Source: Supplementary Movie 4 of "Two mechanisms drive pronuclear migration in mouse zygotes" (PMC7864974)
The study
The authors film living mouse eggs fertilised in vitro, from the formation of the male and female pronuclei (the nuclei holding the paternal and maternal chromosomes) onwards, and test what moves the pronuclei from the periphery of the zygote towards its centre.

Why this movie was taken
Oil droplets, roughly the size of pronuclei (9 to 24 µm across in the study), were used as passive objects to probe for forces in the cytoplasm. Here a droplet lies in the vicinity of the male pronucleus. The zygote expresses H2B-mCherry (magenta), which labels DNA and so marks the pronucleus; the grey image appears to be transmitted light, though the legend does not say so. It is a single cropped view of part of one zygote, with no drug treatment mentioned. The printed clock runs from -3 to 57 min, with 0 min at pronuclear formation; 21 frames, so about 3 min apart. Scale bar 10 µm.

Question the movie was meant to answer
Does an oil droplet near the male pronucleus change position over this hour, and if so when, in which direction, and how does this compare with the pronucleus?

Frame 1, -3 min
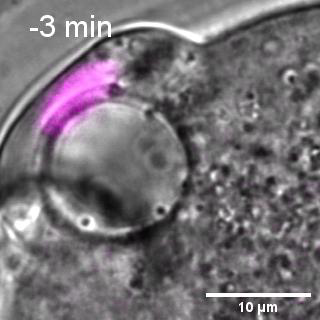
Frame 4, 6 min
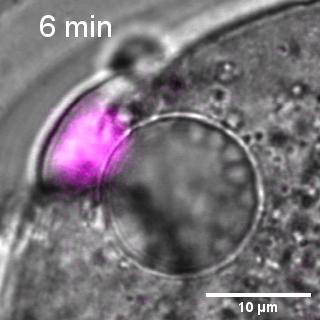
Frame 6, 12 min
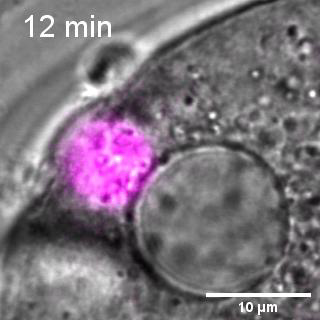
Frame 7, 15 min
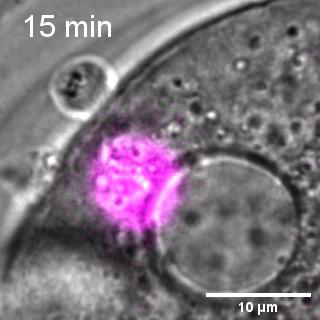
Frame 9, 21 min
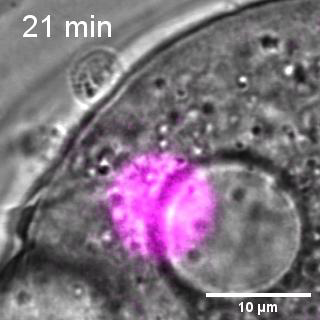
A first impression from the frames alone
The inert droplet starts inward before a rounded pronucleus exists, leads the chromatin, and stalls as the cone disappears. Seen: the droplet already moves roughly 2 to 3 µm between -3 and 0 min, while the H2B-mCherry chromatin is still a thin crescent. It covers most of its path by 12 min and has almost stopped by 21 min, when the cone is nearly flat. Established: oil has no nuclear envelope for motors to grip. Inference: because motion begins before the chromatin rounds up, pushing by a swelling pronucleus is unlikely to have started it. Cone-linked cytoplasmic flow is one explanation. Elastic expulsion of a droplet squeezed into the cone is another, and would be a droplet-specific artefact.

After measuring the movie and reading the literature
Oil droplet moves inward as cone flattens
In the one egg filmed, an inert oil droplet beneath the bulge over the sperm's DNA glides about 12 µm inward and stops as the bulge flattens, mostly before the male pronucleus speeds up; the paper already reports the early move and later standstill, and what pushes the droplet is untested here.

When a mouse sperm's DNA forms its pronucleus, it lies in a bulge of the egg surface, the fertilization cone. Here one oil droplet, about 13-15 µm across, lies just beneath that bulge. This is one droplet in one egg, seen in one plane. The experiments that would identify the push, such as blocking cone flattening or tracking in 3D, are not available, and granule flow could not be measured at 3-min intervals.

The droplet clearly moves inward. It advances about 2-2.9 µm per frame until 9 min, then slows to almost nothing by 18-21 min. It has covered 84% of a 12.8 µm path by 12 min. The cone, measured by hand, falls from about 5 µm high to flat at 15 min. So early travel and a stall as the cone disappears hold.

The claim that the droplet leads the chromatin from the start does not. Between -3 and 0 min chromatin moves at least as far, and the two centres come closer together. The cone membrane moves further still, 3.3 against 1.7 µm on the same axis, then partly reverses. Image drift does not explain this, since cortex beyond the cone does not follow, but rotation or refocus may contribute: the cone notch vanishes and returns and the droplet outline widens. Of two droplet-free movies, one shows a similar jump and one does not.

After 0 min the droplet does outrun the chromatin, until 12 min. The pronucleus then makes its fast run at 12-18 min, and it is similarly late in both droplet-free movies. The droplet still moves about 1.9 µm in that period, and the membrane about 2 µm, so the phases are not cleanly separate. The order fits the paper's two steps: cone flattening, then launch by actin.

From -3 to 12 min the membrane advances 3.8 µm and the droplet 10.0, so the droplet is not simply carried. The growing pronucleus abuts it by 9-12 min and may push. The argument against swelling therefore applies only to the first step, which the membrane shares anyway. Cone-driven flow, expulsion and swelling remain unresolved.

The paper states that droplets near a forming male pronucleus move inward rapidly right after pronuclear formation, then stay. The core finding is published. None of the main figures opened shows a droplet, and Supplementary Fig. 3h-j, which plots this experiment, was not supplied. What remains is a timing detail from a single cell, so I score it low.

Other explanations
1. Growing pronucleus pushes the droplet after 0 min (35-40% as substantial contributor; compatible with the best explanation). For: edges abut at 9-12 min (r 7.9/7.3, chromatin near edge 7.2/7.1 µm); pronuclear thickness grows 4.3 µm from 0 to 12 min while the droplet-to-membrane gap opens about 7 µm. Against: chromatin area grows only about 12% from 0 to 3 min while the droplet moves 2.0 µm, and 3D contact is unseen. The first reader's argument excludes swelling only as trigger of the first step.
2. Elastic or capillary expulsion of a squeezed droplet (15-20%). For: outruns the membrane. Against: outline fitted by a circle in every frame; squeeze in z unseen.
3. First step only: rotation or refocus as substantial part (about 45%). For: membrane, chromatin and droplet jump together, membrane partly reverses, notch vanishes and returns, Movie 5 similar. Against: distant cortex does not follow; Movie 6 has no such jump; later droplet steps are of the same size.
4. Plain image drift (<5%).
5. Spire/Formin launch as main driver of the droplet (10%). Against: it slows as the pronucleus launches. For: Movie 12; and Fig. 5a shows actin behind a pronucleus within minutes, so actin could act early.
6. Global pressure gradient. Against: the paper's droplets away from the cone did not move inward.

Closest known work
Nearest: PMC7864974 (opened; source): same movie, same early inward move and standstill, same cone account. Left as new, in one cell: frame-by-frame order and the droplet outrunning the membrane; possibly plotted in unseen Supplementary Fig. 3h-j. PMC7054987 (opened, passages): oil droplets in mouse oocytes centred by an actin-based mechanism; same probe, but oocyte, over hours, no cone. PMC4725770 (opened, passages): F-actin/myosin-Vb coarse centring of zygote pronuclei over 12-15 h; 0.1 µm beads not centred; no oil droplets in the passages read. PMC2746308 (not opened, search abstract only): sperm chromatin induces cortical polarization and a cone.

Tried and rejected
Granule velocimetry, two settings: uninformative, including in the slow late period, so it had no working positive control and its negative counts for nothing. First membrane detection had one faulty line and some jumps; repeated on six lines in a restricted window. Some cortex columns beyond the cone are noisy; a line fit was used. Movie 12 tracker lost the droplet. Movie 6 membrane threshold unstable late, not used. My earlier wording that the droplet gets almost none of the later push was too strong and is withdrawn. Searches returned no other report of droplets at a fertilization cone.

